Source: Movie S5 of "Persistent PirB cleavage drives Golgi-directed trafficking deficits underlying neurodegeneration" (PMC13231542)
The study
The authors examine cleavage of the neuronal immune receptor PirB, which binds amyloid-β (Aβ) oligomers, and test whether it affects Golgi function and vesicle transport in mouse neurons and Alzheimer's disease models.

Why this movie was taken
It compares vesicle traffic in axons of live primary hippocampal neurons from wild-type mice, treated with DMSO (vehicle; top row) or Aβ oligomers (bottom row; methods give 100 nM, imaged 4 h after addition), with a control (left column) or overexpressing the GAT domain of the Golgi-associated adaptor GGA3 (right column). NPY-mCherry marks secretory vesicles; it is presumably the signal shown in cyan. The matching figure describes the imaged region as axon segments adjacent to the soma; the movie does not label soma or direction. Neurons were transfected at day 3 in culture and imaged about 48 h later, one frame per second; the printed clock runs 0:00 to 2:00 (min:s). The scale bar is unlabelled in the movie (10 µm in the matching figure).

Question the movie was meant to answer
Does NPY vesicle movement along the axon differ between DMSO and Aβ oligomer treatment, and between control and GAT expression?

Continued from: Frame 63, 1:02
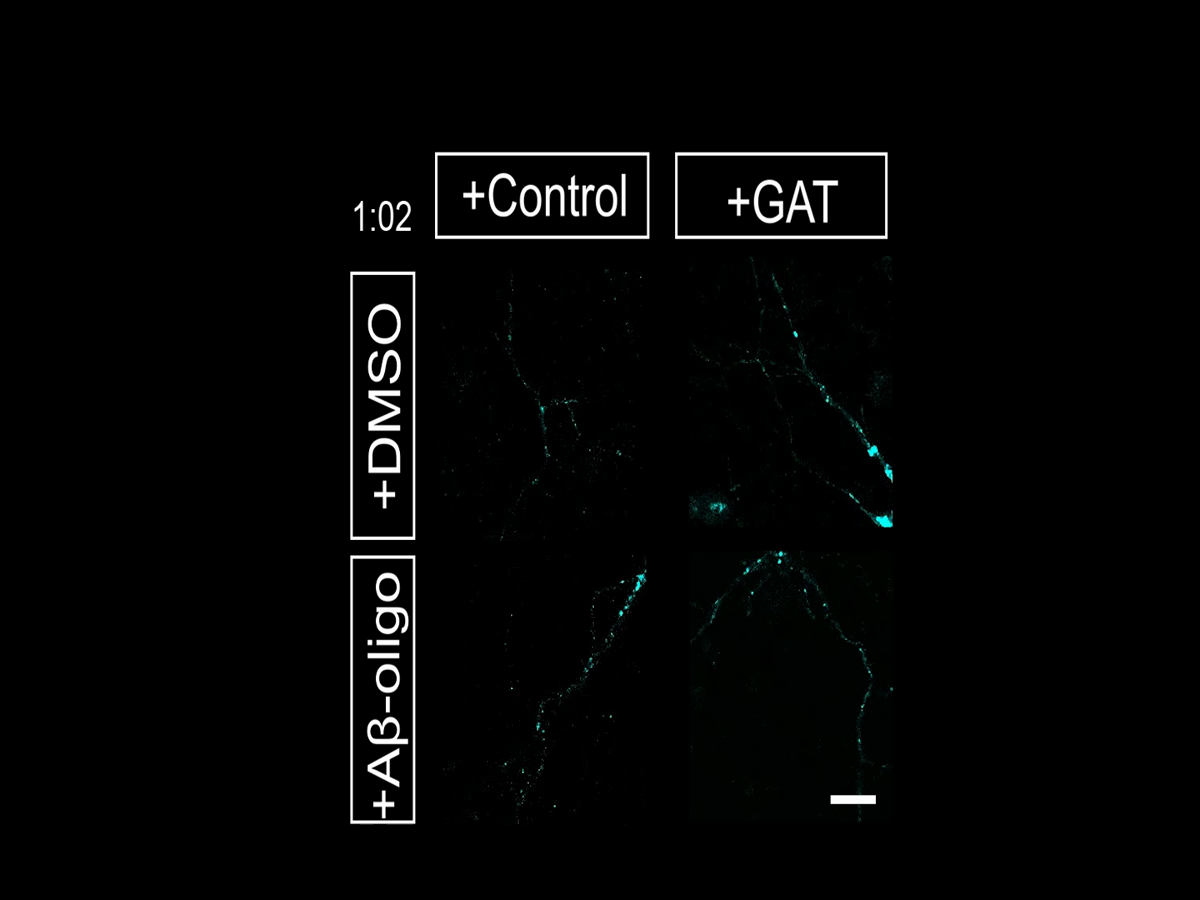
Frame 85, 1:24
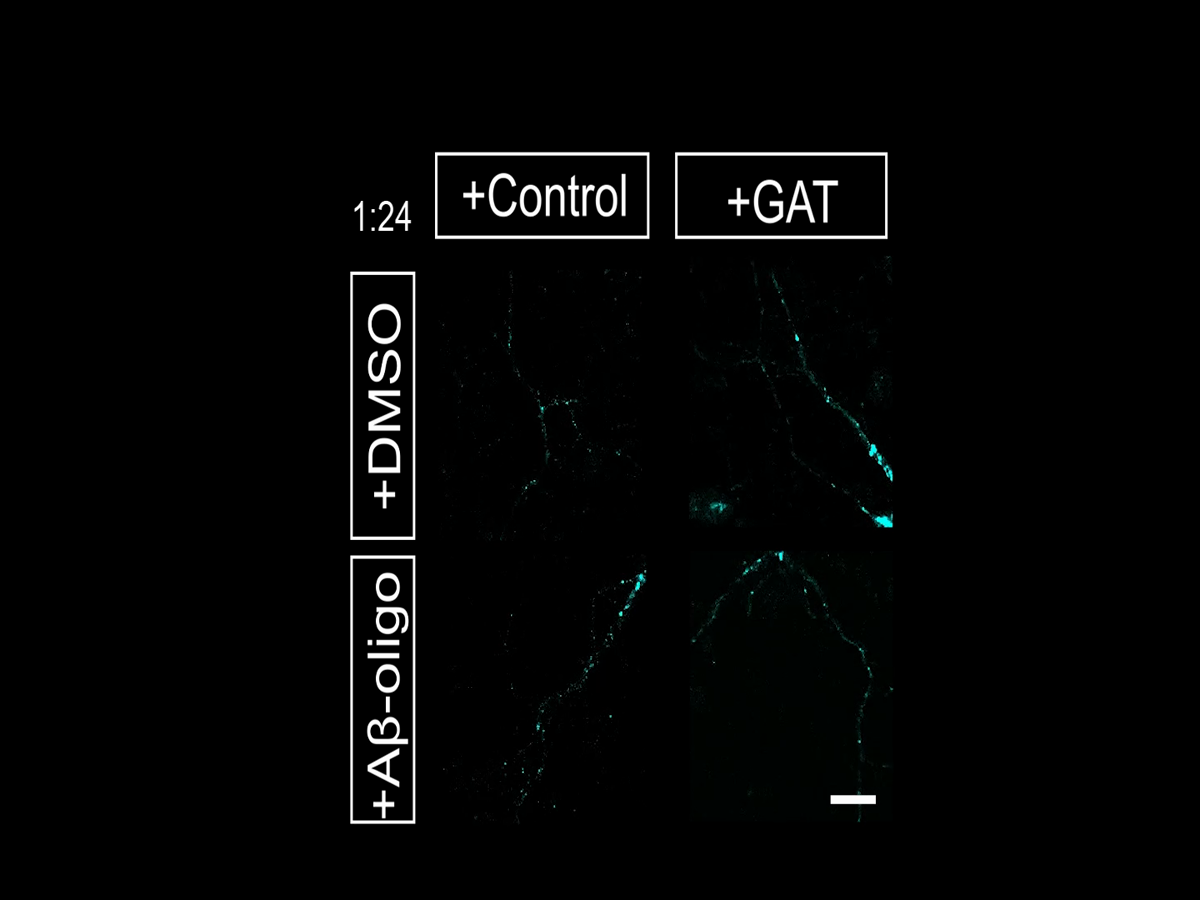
The neurons now show how parked pools and running vesicles exchange. In DMSO + GAT, NPY cargo filled the gap between the two large clusters on the thick neurite around 1:10 to 1:16, spreading from the one at the edge of the field toward the other. The bright NPY cargo that had extended out of the corner cluster draws back over the same period. The bright upper-shaft punctum finished its 2 µm return by about 1:05 and has since stayed still.

In the DMSO control, the vesicle that crossed the branch point is now about 20 µm beyond it on the lower neurite (if the bar is 10 µm), and the one running up the shaft stopped at about 1:10 and has been parked since. The punctum 5 µm along the side branch has held its site since about 1:00.

In Aβ + GAT, a vesicle on the left branch reversed and ran back out of view. At the apex, the nearer of two bright puncta shifted about 1.5 µm to meet the other, which did not move, so they now form one elongated spot. That is contact or overlap; fusion cannot be judged.

The Aβ control keeps both its clusters and its separate puncta in place.

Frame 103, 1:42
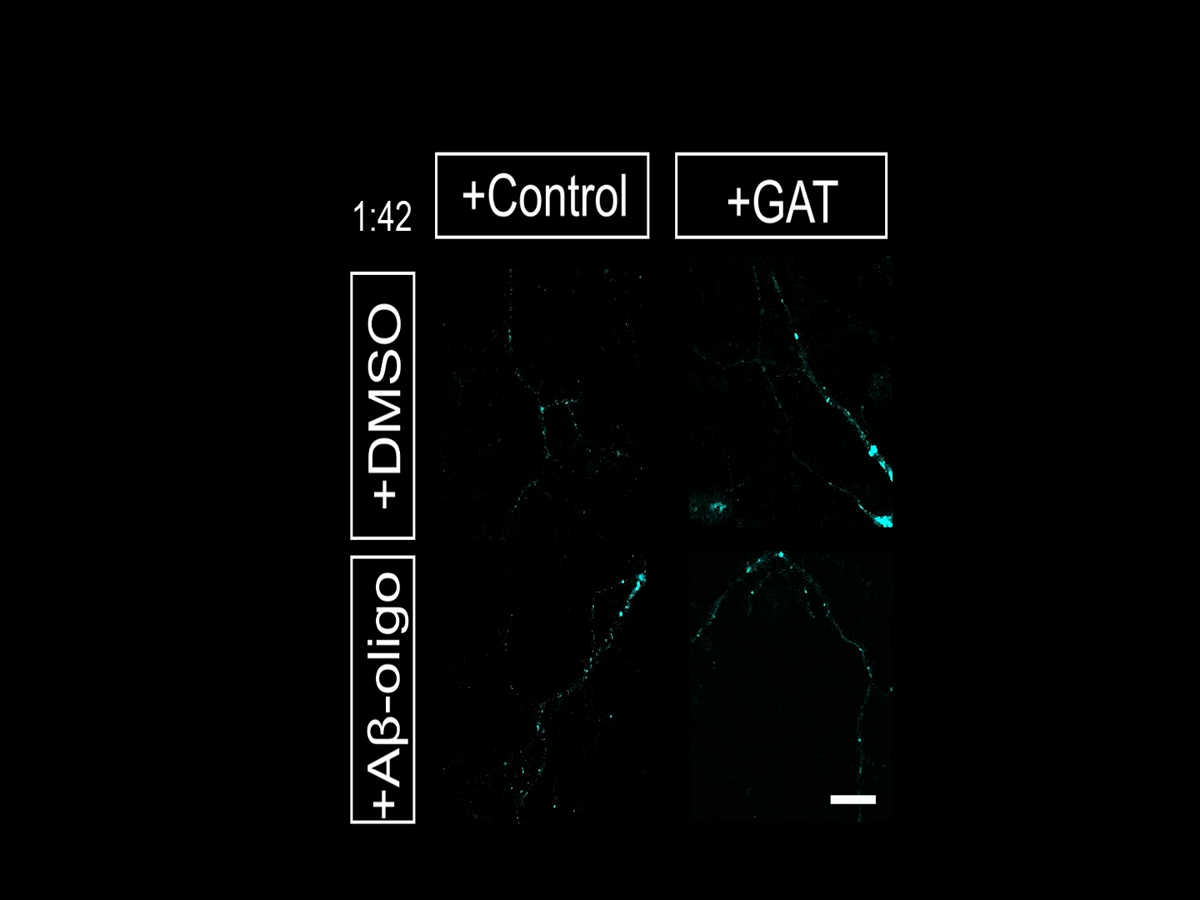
The DMSO control axon shows a parked vesicle restarting. The one that had sat on the upper shaft since about 1:10 left at 1:28 and ran roughly 14 µm farther from the branch point in 8 s, close to 1.8 µm/s (if the bar is 10 µm), so an 18 s pause was not permanent tethering. On the lower neurite, two bright puncta did not simply vanish: they moved on together away from the branch by about 5 µm and dim as they enter the thin distal stretch, perhaps by leaving focus. The branch-point pool persists.

In Aβ + GAT, a vesicle beyond the bend ended its own pause at about 1:26 and ran 17 µm away from the apex at 1.1 µm/s, passing a vesicle that has been parked at one site since 0:52. Moving and parked cargo thus share the same track, which suggests that the pause belongs to the individual vesicle and is not a block of the whole axon. The joined apex puncta remain unresolved from each other.

In DMSO + GAT, vesicles on the thin neurite creep toward the corner cluster, and the bright upper-shaft punctum stays put. In the Aβ control, no parked vesicle restarts.

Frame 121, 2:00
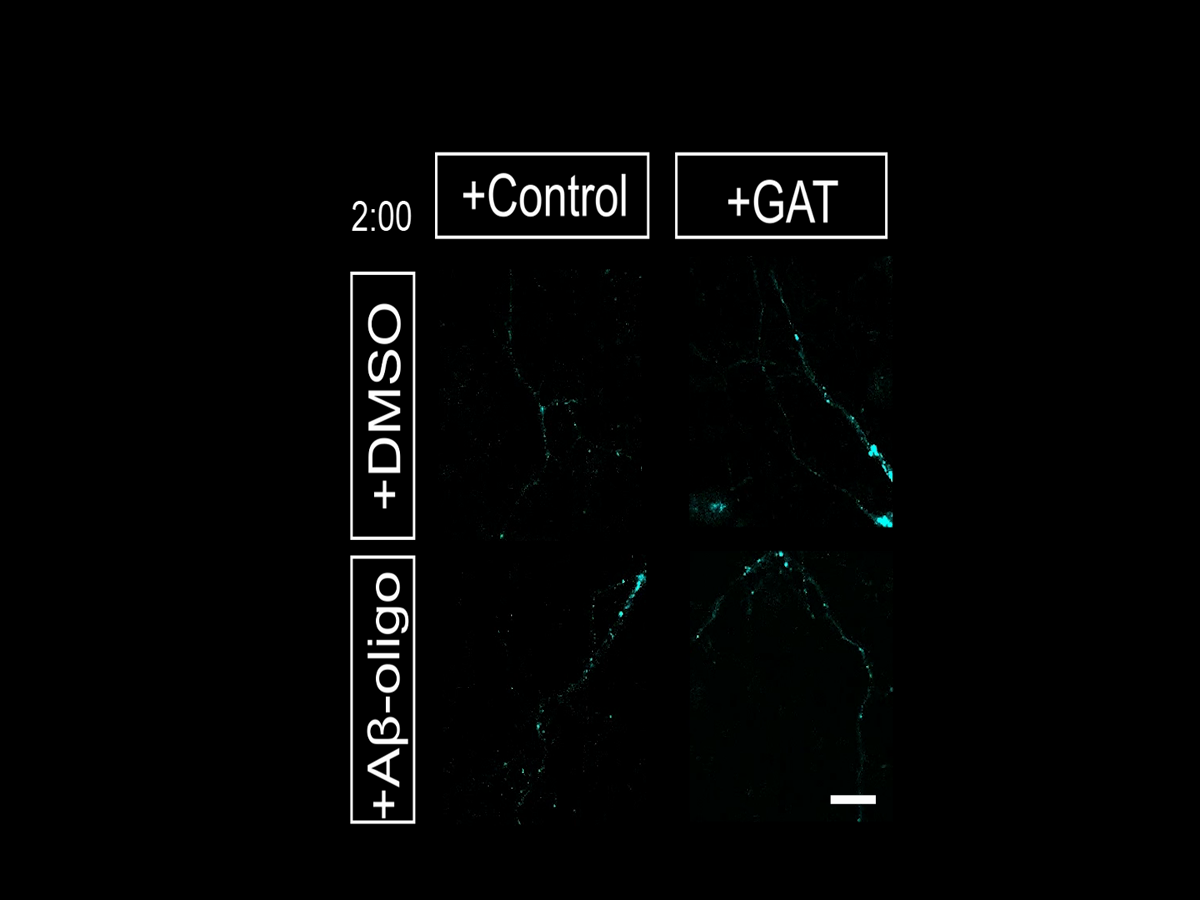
The neurons end as they behaved throughout: NPY vesicles travel in three conditions and stay fixed in the Aβ control. In the DMSO control, a vesicle from the lower neurite ran about 16 µm toward the branch point and slowed just short of it (if the bar is 10 µm). A bright punctum brightened abruptly at the far end of the lower neurite near 1:54 and creeps slightly inward. No track as bright leads to it from the axon, so it probably entered from beyond the imaged segment.

In Aβ + GAT, one apex punctum left its partner at about 1:50 and now lies some 2.5 µm away, starting down the right side. The partner never moved, so the earlier joined spot was a temporary meeting and not fusion into one lasting organelle. Far down the right branch, the vesicle parked since 0:52 restarted at 1:45, ran about 4 µm toward the apex and then slowed to a creep.

In DMSO + GAT, vesicles still move along both thin branches, and the large clusters persist.

In the Aβ control, puncta along the whole axon sit where they began. That would fit transport arrest by Aβ oligomers and its relief by GAT, but one field per condition cannot exclude an unhealthy axon; kymographs of many axons are needed.

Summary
Neurons package NPY-mCherry into dense-core vesicles at the Golgi. From other work, kinesin and dynein then move them along axonal microtubules in runs broken by pauses. Three of the four conditions show exactly that, and the Aβ control does not (distances assume a 10 µm bar).

In the DMSO control, a vesicle left the branch point at 0:02 and ran out of the top of the shaft by about 0:25, at 1.3 µm/s. Another came down the shaft, crossed the branch point at about 0:43, paused just beyond it and reached the lower neurite, some 50 µm in about 100 s. Others ran both ways, and one parked for 18 s before leaving again at 1:28. In DMSO + GAT, a vesicle ran more than 50 µm along the thin neurite by 1:04, and cargo spread between the large clusters at 1:10–1:16. In Aβ + GAT, vesicles ran, paused and reversed on both long branches. In the Aβ control, clusters and separate puncta alike kept their sites for two minutes, with shifts of at most about 0.4 µm. Soma direction is unknown, so outward and returning runs cannot be told apart.

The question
For these four fields the answer is clear. NPY vesicles travel along the axon in the DMSO control (for example 0:02–0:25, 0:50–1:10, 1:28–1:36), in DMSO + GAT (0:10–1:04) and in Aβ + GAT (0:04–0:38, 0:43–0:52, 1:26–1:51). No travelling vesicle is seen in the Aβ control, although its outer axon is sparse enough that vesicles much dimmer than those running in the DMSO control would be seen. Large parked clusters occur in both the Aβ control and DMSO + GAT, so parking itself does not mark Aβ; the loss of movement does. This fits arrest under Aβ oligomers and movement preserved by GAT. It does not prove either, because each condition has one field and a damaged axon would look the same. In other work, acute Aβ(1-42) slowed BDNF vesicles in hippocampal axons without stopping them, whereas another group reported complete disruption through NMDA receptors and GSK-3 (both described in PMC4736975). Speeds follow the printed clock; about one image in six is a repeat, so true speeds could be up to a fifth higher.

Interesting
1. The Aβ control axon is still along its whole visible length, clusters and lone puncta alike. A shared cause, such as motors failing to engage, damaged microtubules or energy loss, fits better than a local jam. Confidence is high for the stillness, low for the cause. Imaging mitochondria and microtubule plus ends in the same axon, before and after Aβ and in PirB-knockout neurons, would separate these.

2. The DMSO control branch point keeps an NPY pool throughout, yet vesicles leave it and others pass straight through. The pool dims by about a quarter in the first half minute, from departures or bleaching. Confidence is high for passage, low for turnover of the pool. Photobleaching the pool and watching recovery would test whether passing vesicles join it.

3. In Aβ + GAT, one apex punctum arrived by 0:28, met a stationary one at 1:24 and left again from about 1:50. This suggests a docking site that holds vesicles briefly without fusing them. Confidence is moderate, because the two were unresolved for some 25 s and might have swapped places. Two-colour vesicle labelling would test this.

